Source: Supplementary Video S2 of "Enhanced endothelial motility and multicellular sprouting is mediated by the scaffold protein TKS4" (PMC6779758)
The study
The authors silence the Tks4 gene with siRNA in primary human endothelial cells, film the cells in several culture environments (flat coated surfaces, 3D gels, sprouting aggregates), and track their movement to test what Tks4 does in it.

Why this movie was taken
It is part of the test of random motility on 2D surfaces. Human umbilical vein endothelial cells (HUVEC) are on plastic coated with collagen I (according to the methods, a thin 1.7 mg/ml collagen I gel layer) in EGM-2 medium. Left panel: control siRNA ("control-si"). Right panel: Tks4-specific siRNA ("Tks4-si"). The two are parallel cultures. Phase contrast, 10x objective, no fluorescent marker. Images were taken every 10 min according to the methods; the printed clock runs from 0 h to 24 h. Scale bar 100 µm. The file order and caption point to S2; another movie of the paper shows HUVEC inside a collagen I gel and has the same panel order.

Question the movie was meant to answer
How do endothelial cells with and without Tks4 move on a collagen I-coated surface, and does their motility differ?

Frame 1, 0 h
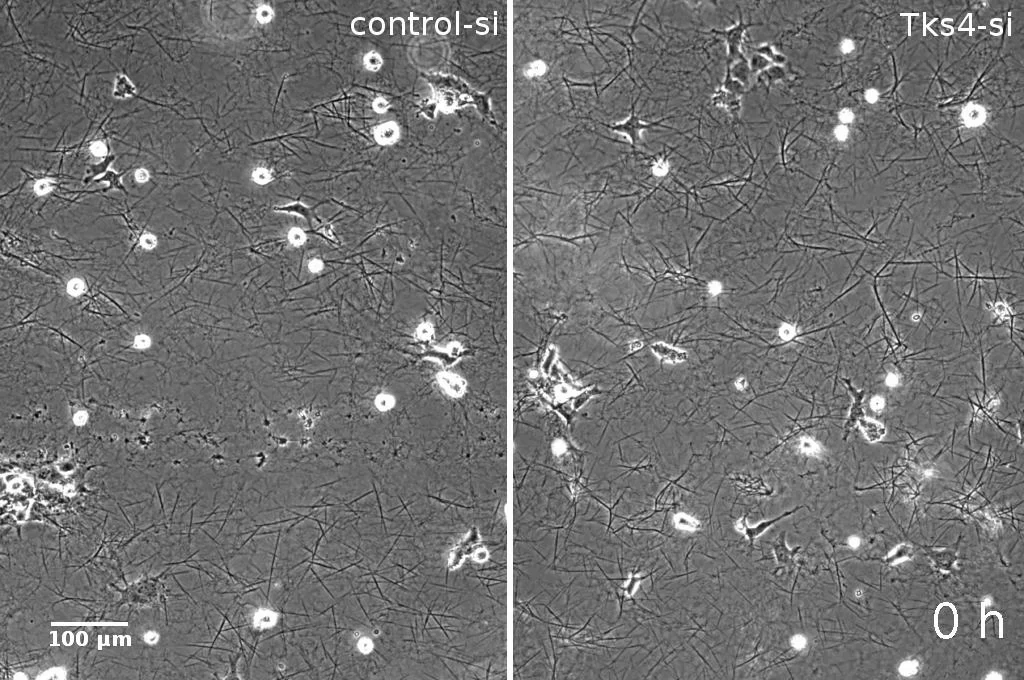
Human umbilical vein endothelial cells sit sparsely on a thin collagen I gel, whose fibril bundles show as dark needles between them. Endothelial cells normally grip collagen through integrins such as α2β1, push out actin-driven protrusions and pull themselves forward with actomyosin, while growth factors in EGM-2 keep them motile. Tks4 is a scaffold with a lipid-binding PX domain and four SH3 domains. In other cells, Src phosphorylates it and it helps build podosomes and invadopodia, actin structures that focus matrix proteases. In HeLa cells it also serves ordinary protrusion: its loss reduced EGF-induced lamellipodia and cut spread area on fibronectin by about 25% (PMC3160312). Silencing it therefore asks whether endothelial spreading and crawling over collagen need this scaffold too.

At 0 h, both cultures are only partly spread. Many cells are still round and strongly refractile, so they are thick and weakly attached, probably because they were seeded recently, though some may be dying. Others have already flattened or sent out pointed arms, including a star-shaped Tks4-si cell whose tips run along nearby fibrils, and a few cells form small clusters. Attachment and early spreading therefore occur with either siRNA. Fibrils converge on some round cells, which may mean the cells are pulling on them or simply that they settled where bundles meet. One still frame cannot show motility, and phase contrast cannot confirm the knockdown.

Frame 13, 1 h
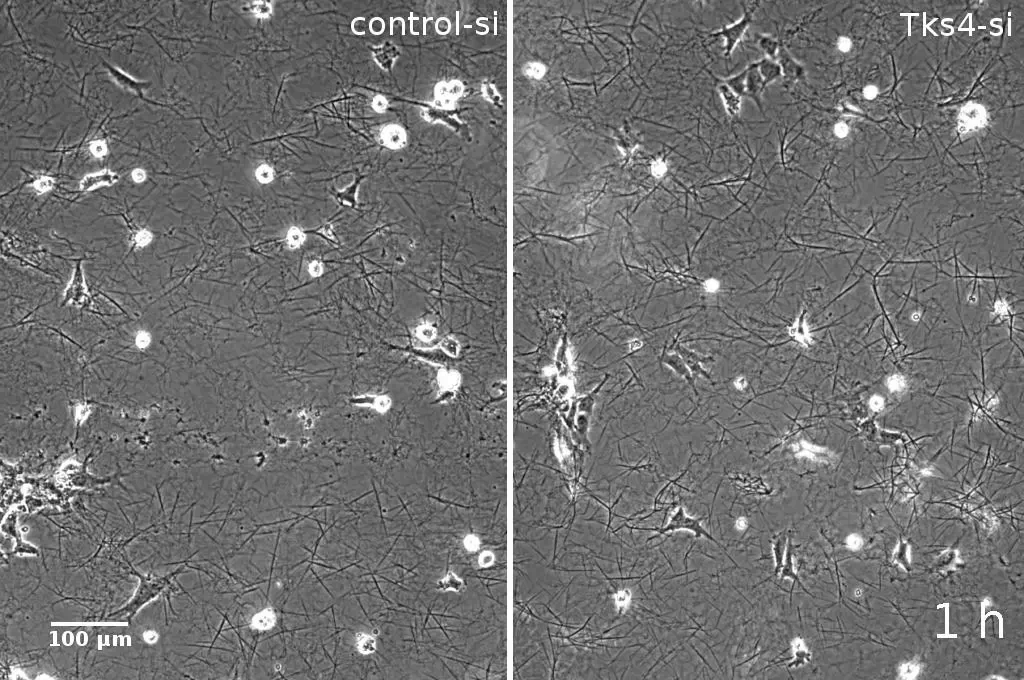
Endothelial cells in both cultures are turning weak attachment into spreading, and some have begun to crawl. Integrin engagement with collagen probably triggers Rac- and Arp2/3-driven actin protrusion, while myosin pulls against the new adhesions. Several round cells flatten in place: one control-si cell becomes a long triangle and another pushes out a single arm, while a Tks4-si cell opens into three arms. This supports recent seeding over death for those cells, though many others remain round.

One already polarized control-si cell travels about 65-70 µm, mostly within the first hour, swapping one leading arm for another on the way, then slows and changes shape. A Tks4-si cell elongates and appears to shift some 50 µm. Another Tks4-si cell rounds tightly before 1 h and then lengthens and develops a cleft, which could be the start of a division. Nearby fibrils hold their places, so this is crawling, not drift. The star-shaped Tks4-si cell draws in its arms and loses contrast, perhaps by detaching or changing depth in the gel. Spreading and early movement therefore persist with Tks4-si, but these few cells cannot rank the cultures' speeds.

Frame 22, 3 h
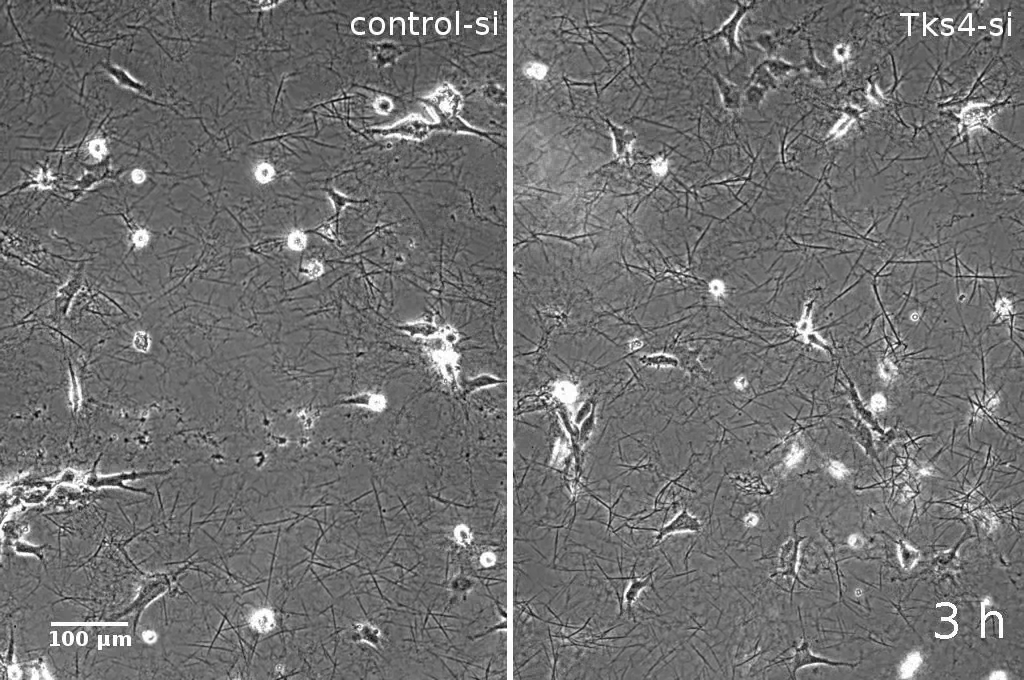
Endothelial cells in both cultures keep moving from attachment into polarized spreading, and isolated round cells fall from about 13 per culture in the first two hours to about 8-9 now. In control-si, a large round cell flattens within the first hour, then lengthens against a neighbouring cluster and sends out a long arm. Another round cell becomes a spindle, and the cluster at the lower left extends a long process over the gel. In Tks4-si, round cells likewise become triangular or spindle-shaped, and a broad, many-armed cell narrows into a spindle while shifting about 30 µm. Actin protrusion paired with myosin-driven rear retraction probably drives these changes, so neither seems to need normal Tks4 levels, if the knockdown worked.

One Tks4-si cell becomes two. The ball that had lengthened and cleft pinches into two bright bodies soon after 2 h, stays joined by a thin bridge for under an hour, then separates into two cells. This is probably cell division, although two overlapping cells pulling apart would look similar.

Spreading is reversible: an elongated Tks4-si cell at the left cluster pulls in to a bright ball and stays round, through contraction, loss of adhesion or perhaps entry into mitosis. Fibrils radiate from several spread cells but do not visibly shift, so traction is only a guess. Net travel is modest in both cultures.

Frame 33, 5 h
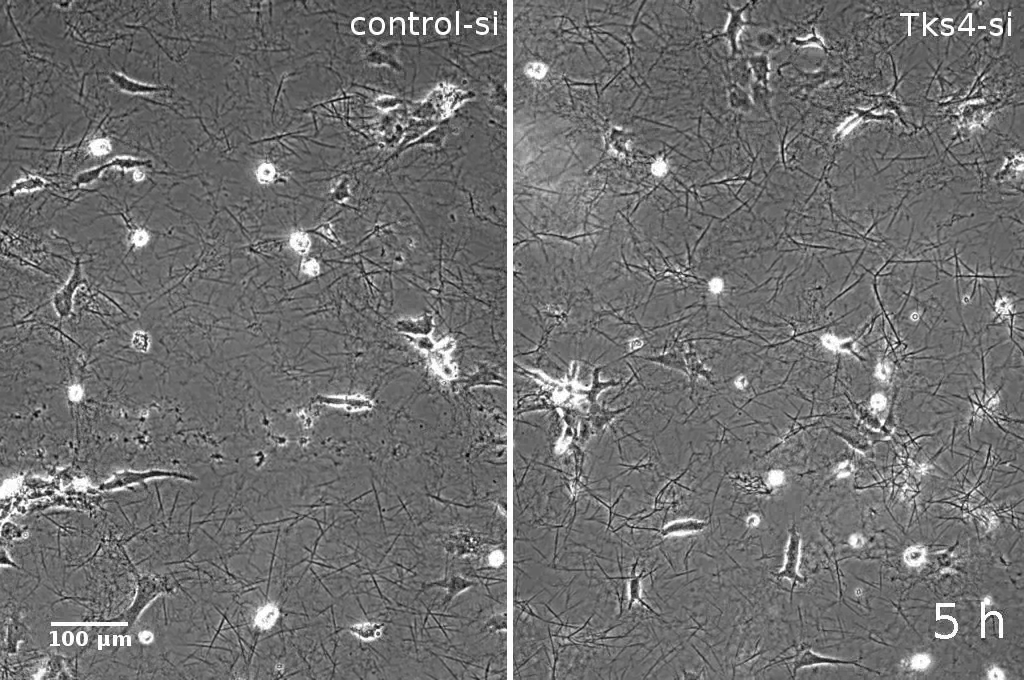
Endothelial cells in both cultures now switch repeatedly between spread and contracted shapes, so adhesion is dynamic and not steadily maturing. In control-si, a star-shaped cell and a neighbouring triangular one stretch into spindles, and a round cell with one arm lengthens into a spindle. A cell at the lower-left cluster pushes its tip roughly 25-30 µm farther over the gel. In Tks4-si, a triangular cell narrows into a spindle, while another elongated cell flattens and shifts some 30 µm.

Contraction also occurs with either siRNA. A control-si spindle abruptly becomes a ball near 5 h, a Tks4-si cell rounds early, and the many-armed Tks4-si cell draws in its arms, shifts about 40 µm, then puts out a short process. Myosin contraction outpacing adhesion probably explains this; mitotic entry remains possible for the balls. The earlier ball in the Tks4-si left cluster gives way to several radiating arms, so its rounding was apparently reversible, although neighbours may supply some arms and no division is resolved.

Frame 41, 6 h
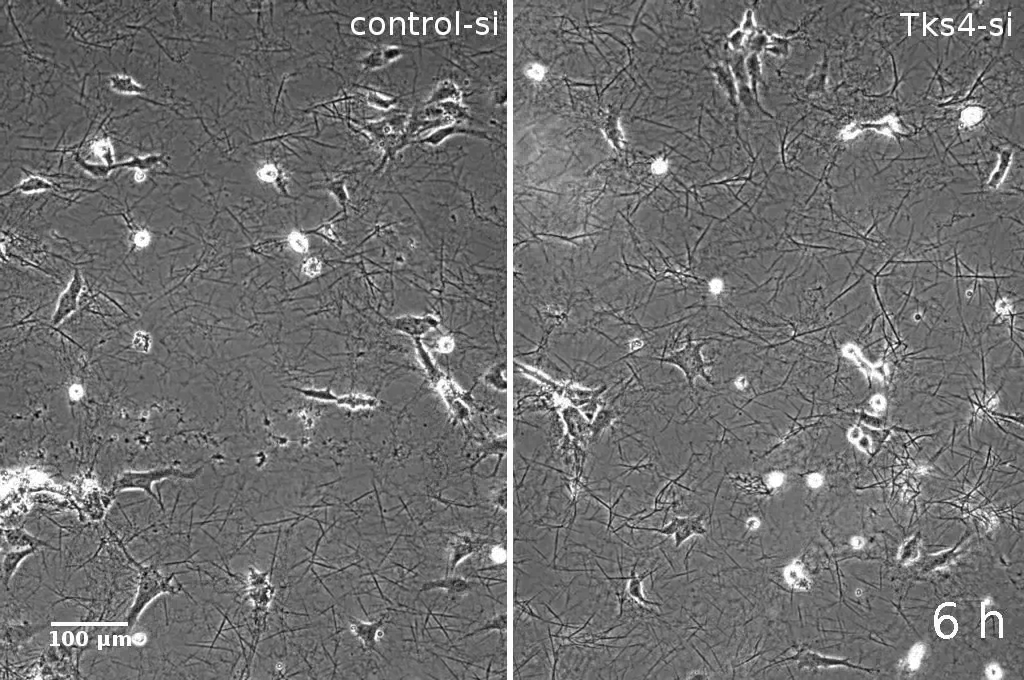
Endothelial cells in both cultures keep cycling between adhesion and contraction, so the cells spend much of their activity on reshaping and little on travelling. In control-si, a large round cell near the bottom flattens early in the interval into a ragged, spiky-edged body, while a spindle extends a thin process some 25 µm without its rear following. The right-hand cluster loosens: an elongated cell now spans its upper and lower parts, and a round cell becomes distinct beside it.

Tks4-si cells go both ways too. A round cell at the lower right spreads, and two nearby cells become star-shaped. Meanwhile, an upright spindle first widens into a triangle, then contracts into a ball, and another spread cell at the upper right rounds abruptly. One small cell shifts roughly 35 µm, elongating briefly before rounding again, probably by protruding and then contracting. Local Rac-driven protrusion competing with RhoA-myosin tension could explain this cycling, which visibly persists with Tks4-si. Mitotic rounding remains possible, but no division is clear.

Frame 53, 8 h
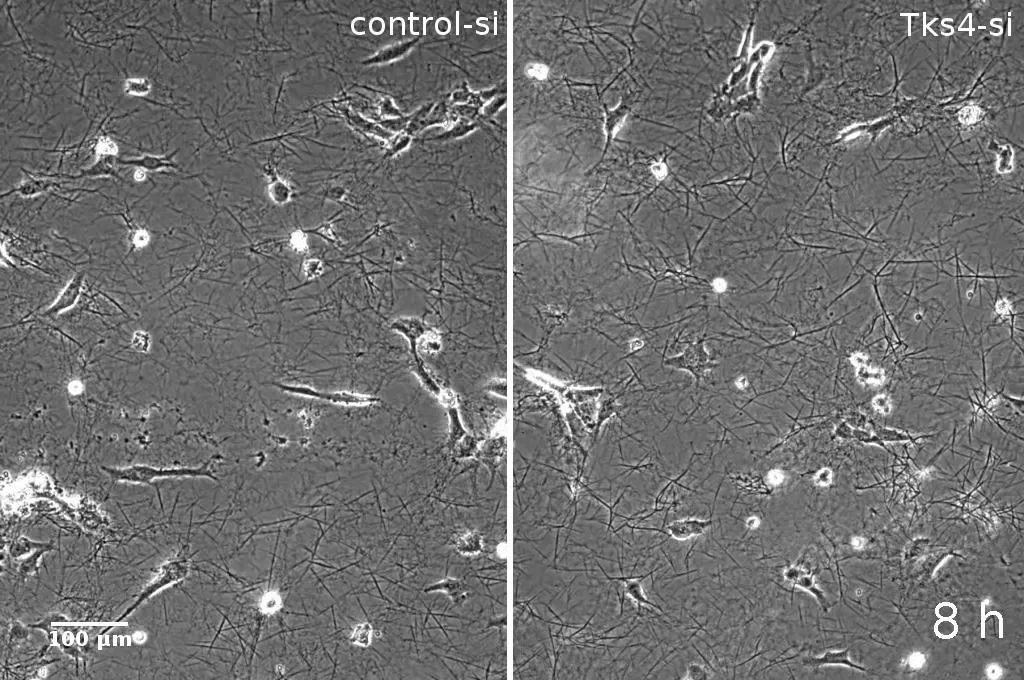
Endothelial cells in both cultures now stretch into long spindles more often, but mainly by extending their ends and not by carrying the whole cell forward. In control-si, the arm-bearing cell at the lower-left cluster separates from it by about 7 h and becomes a spindle roughly 150 µm long. The central spindle advances one tip 25-30 µm while its other end stays put, so protrusion probably outruns rear release. Cells in the upper-right cluster line up into a chain, perhaps held by cell-cell contacts. In Tks4-si, a compact cell at right opens into a spindle, one star-shaped cell narrows, and a round cell spreads.

Contraction continues too. The ragged control-si cell near the bottom polarizes, then rounds abruptly close to 8 h, while a round cell beside the right-hand chain becomes lobed, consistent with blebbing. A V-shaped Tks4-si group collapses into balls, and a flat Tks4-si cell near the top rounds around 7 h, then flattens again, without visible daughters. Neither culture clearly travels farther.

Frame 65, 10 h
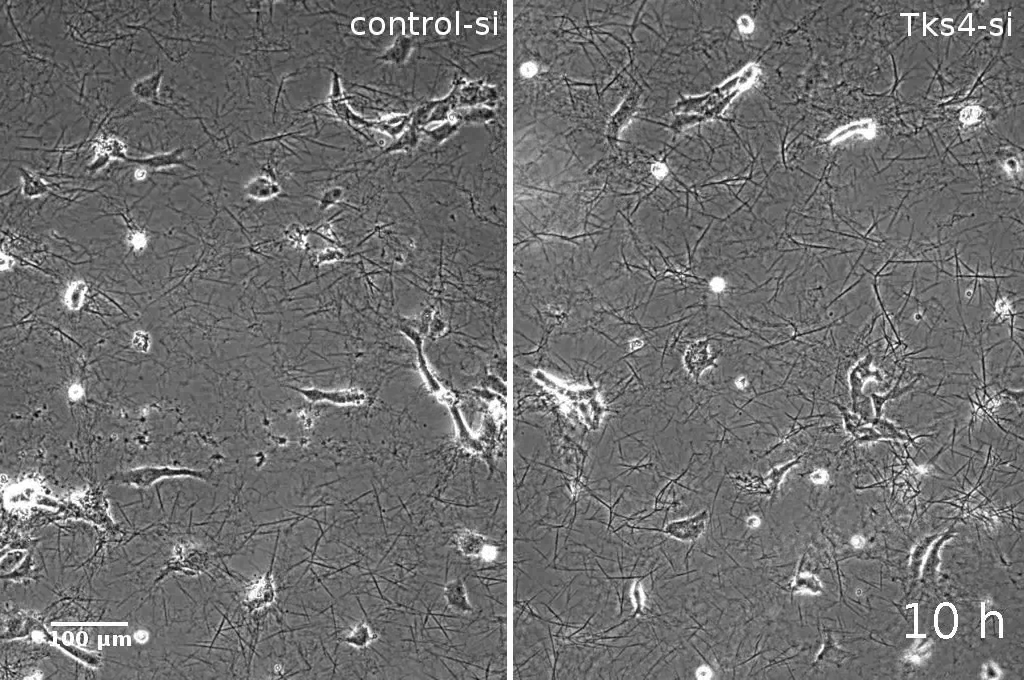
Endothelial cells in both cultures are shortening their spindles and re-spreading their balls, so most of this interval is again shape cycling rather than travel. In control-si, the lower spindle quickly pulls its long tail into its body and becomes ragged and spiky. The central spindle first pushes its thin front some 20 µm farther while its rear creeps in, then the front snaps back by about 40 µm within roughly 20 min, just before 10 h, leaving the cell about 90 µm long. Myosin contraction probably broke the young front adhesions before they could hold, which cancels the advance. Several round control-si cells flatten, including the one near the bottom and the lobed one beside the chain, so that blebbing did not mean death. One bright ball abruptly fades to a granular patch over about 30 min, through flattening or lysis.

Tks4-si cells do the same. The collapsed V-shaped group reopens into arms joining its neighbour, so its rounding was reversible, and a nearby ball polarizes after 9 h. Meanwhile the left cluster compacts and an upper-right spindle retracts its tail. The top Tks4-si group extends about 45 µm. Retraction and recovery thus persist with Tks4-si, with no clear speed difference.

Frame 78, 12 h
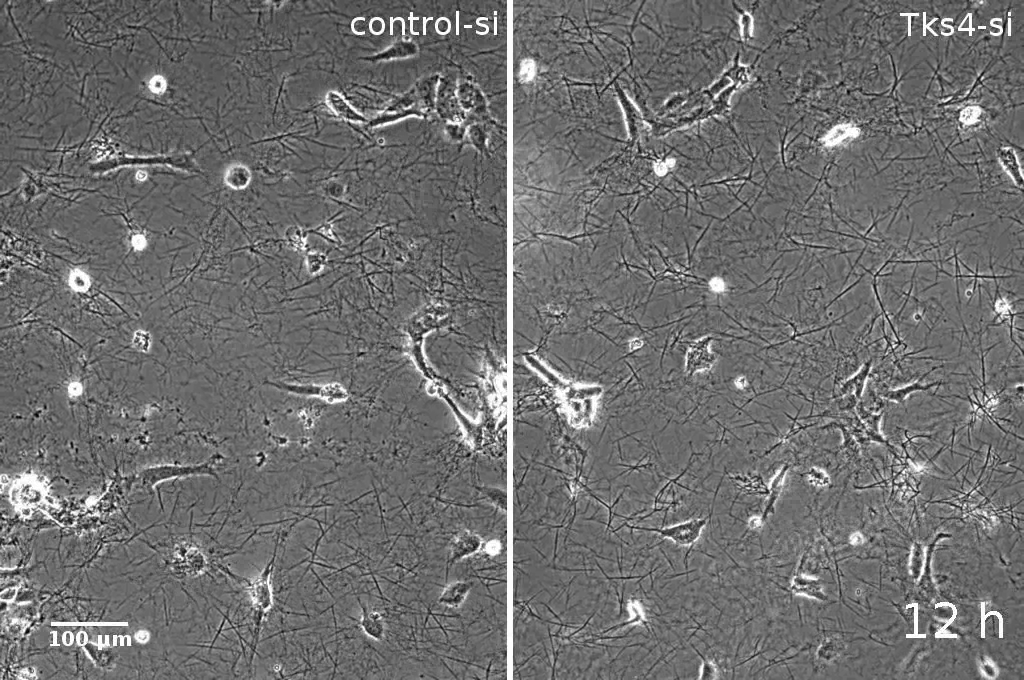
Control-si cells now round up more often, but most remain able to re-adhere. The bottom cell contracts to a bright ball by about 11 h, then re-spreads and by 12 h has a process roughly 50 µm long. A lower-right cell rounds near 12 h and flattens again within about 20-30 min. That speed and the lack of visible daughters favour contractile detachment over mitosis. Three other control-si cells end as balls, one after shifting some 35 µm.

The central control-si spindle really travels, about 20 µm: its thin leading end extends, then its thickened rear follows, as expected when myosin releases rear adhesions.

Tks4-si cells still polarize and find neighbours. A spindle lengthens until it touches the top group by about 11.5 h, two round cells elongate, and the former V-shaped group flattens into separate arms. The left cluster stays contracted, and a small ball becomes two-lobed, by blebbing or division. Protrusion persists with Tks4-si, but speed remains unranked.

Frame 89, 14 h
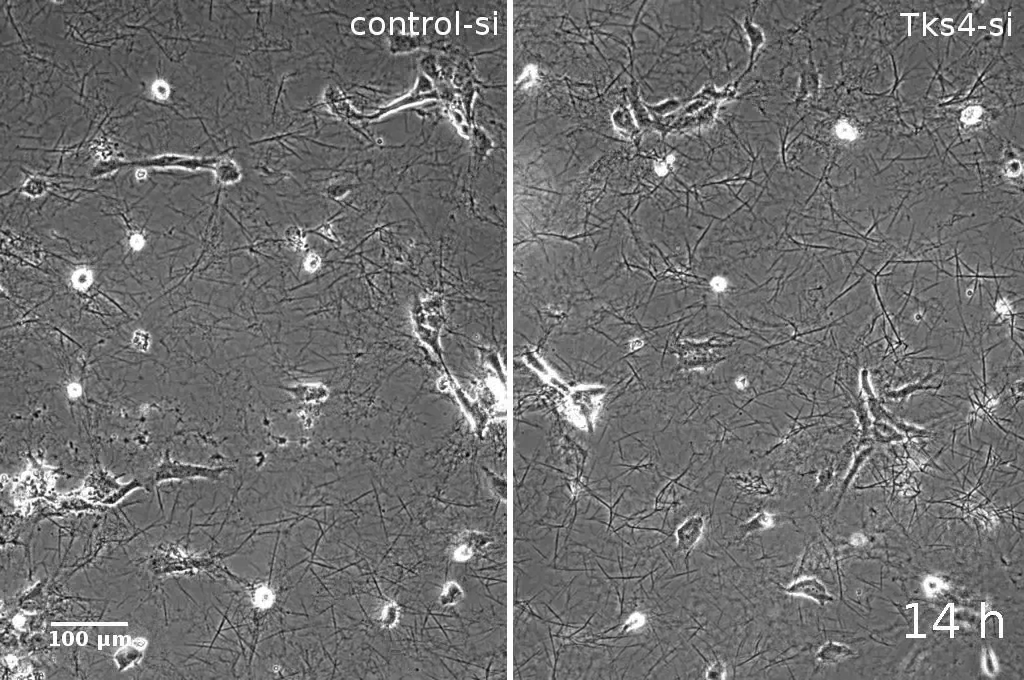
Endothelial cells in both cultures still fail to hold their spread shape for long, while some strengthen links with neighbours. Two bright control-si balls flatten and then round up again within the interval, so their re-adhesion is only brief. The bottom control-si cell collapses from a star to a ball within about 20 min and stays round; contraction is likely, though mitotic entry is possible. The central spindle withdraws its thin leading end, then starts a short new process, so its earlier run did not continue. Above it, a round cell flattens and shifts toward the long upper spindle until they touch.

Tks4-si cells show the same balance. The former V-shaped group extends slender arms, and a top cell opens from a compact shape and reaches the top group. A neighbouring round cell spreads into a ragged patch, whereas the paired spindles at the lower right collapse into a ball. Cadherin adhesion may stabilize the contacts. Protrusion and contraction thus both persist with Tks4-si, without a clear difference in travel.

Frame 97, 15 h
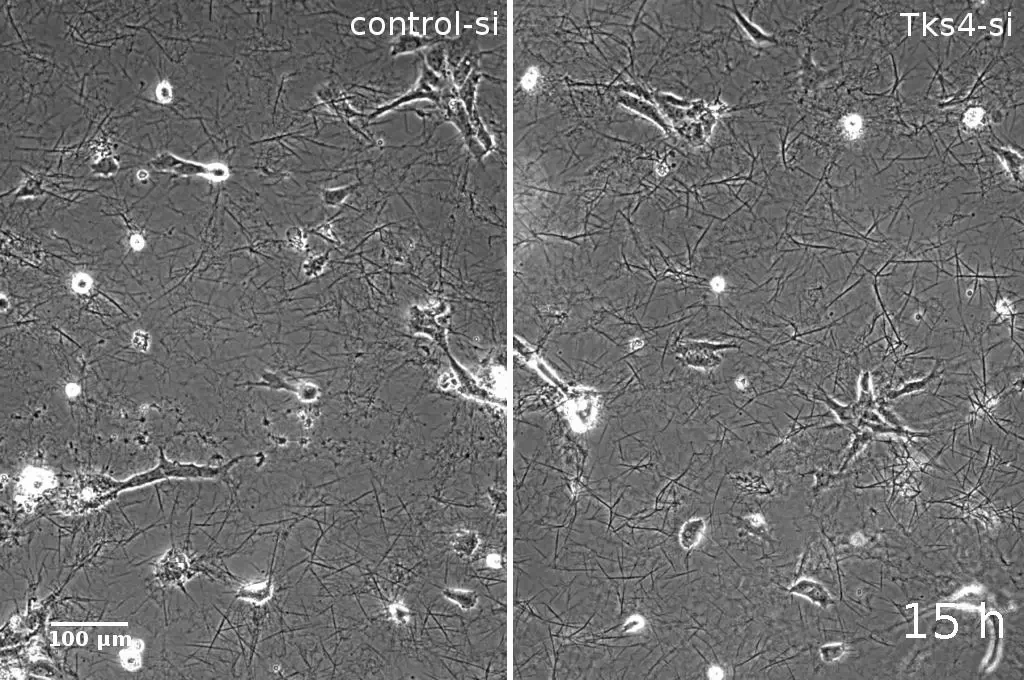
Endothelial cells in both cultures now break links as well as form them, so early contacts still yield to contraction. In control-si, the long upper spindle and the round neighbour it had just reached spanned almost 190 µm; then the spindle lost its hold at the far end and recoiled toward that neighbour, leaving a joined pair about 100 µm long. The new cell contact thus outlasted the older anchorage, as if myosin tension overcame the weaker end. The bottom ball re-spreads within about 10 min without visible daughters, which favours contractile rounding over mitosis. Another control-si cell rounds for only 10-20 min before flattening. The central cell pushes out a process of about 45 µm and then rounds its rear without bringing it forward, while the lower-left chain advances its tip some 40 µm.

Tks4-si cells match this range: one top cell breaks from its group and becomes a free spindle, the group compacts, and the former V-shaped group pulls in its long lower arm while sending out others. A round cell at the right edge elongates. The small two-lobed ball below the top group collapses within about 20 min, just before 15 h, to a shrunken granular remnant, probably by lysis. Again neither culture clearly out-travels the other.

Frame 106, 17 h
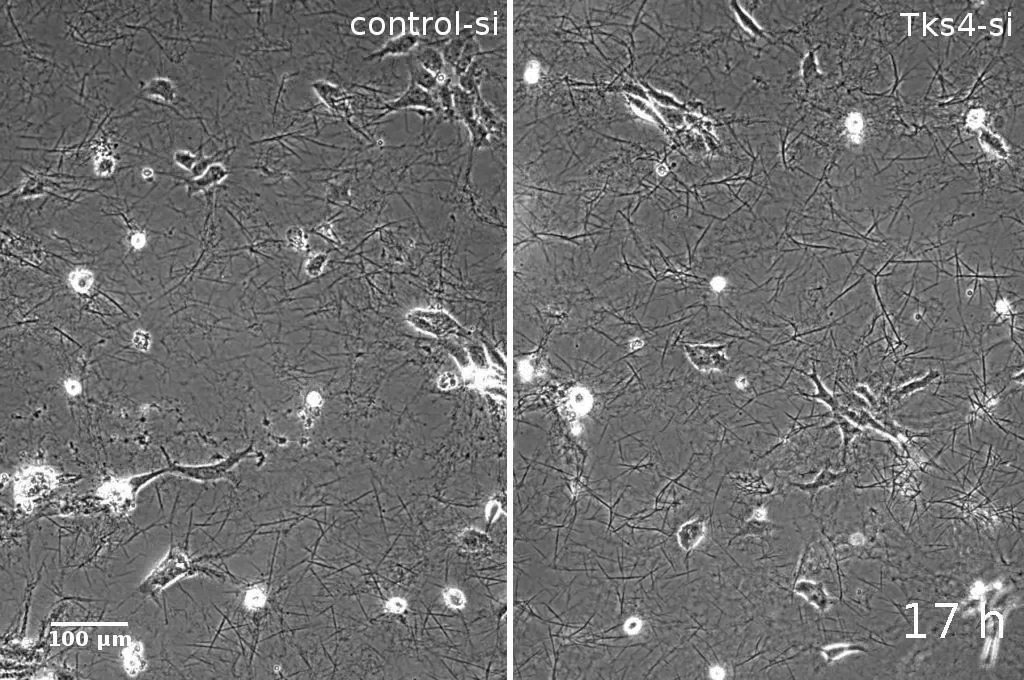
Contraction keeps undoing protrusion in several cells of both cultures, so protrusions are often withdrawn before they can carry the cell forward, although balls do not become more common overall. The central control-si cell pulls its 45 µm process back into its rounded rear over about an hour and ends as a ball: the front retracted to the rear, so that protrusion produced no lasting advance. Two other control-si cells alternate between flat and round about every 20-40 min without visible daughters, more like unstable adhesion under myosin tension than mitosis. In contrast, the ragged bottom cell polarizes to about 100 µm, and the right-hand chain spreads several side-by-side processes.

In Tks4-si, an elongated left-cluster cell rounds early, and its link thins and breaks, leaving separate balls. The former V-shaped group replaces radiating arms with a more aligned form, perhaps through shared tension, while an upper-right cell shifts about 30 µm beside a round neighbour. Reshaping and short displacement persist with Tks4-si, and the cultures' speeds remain unranked by eye.

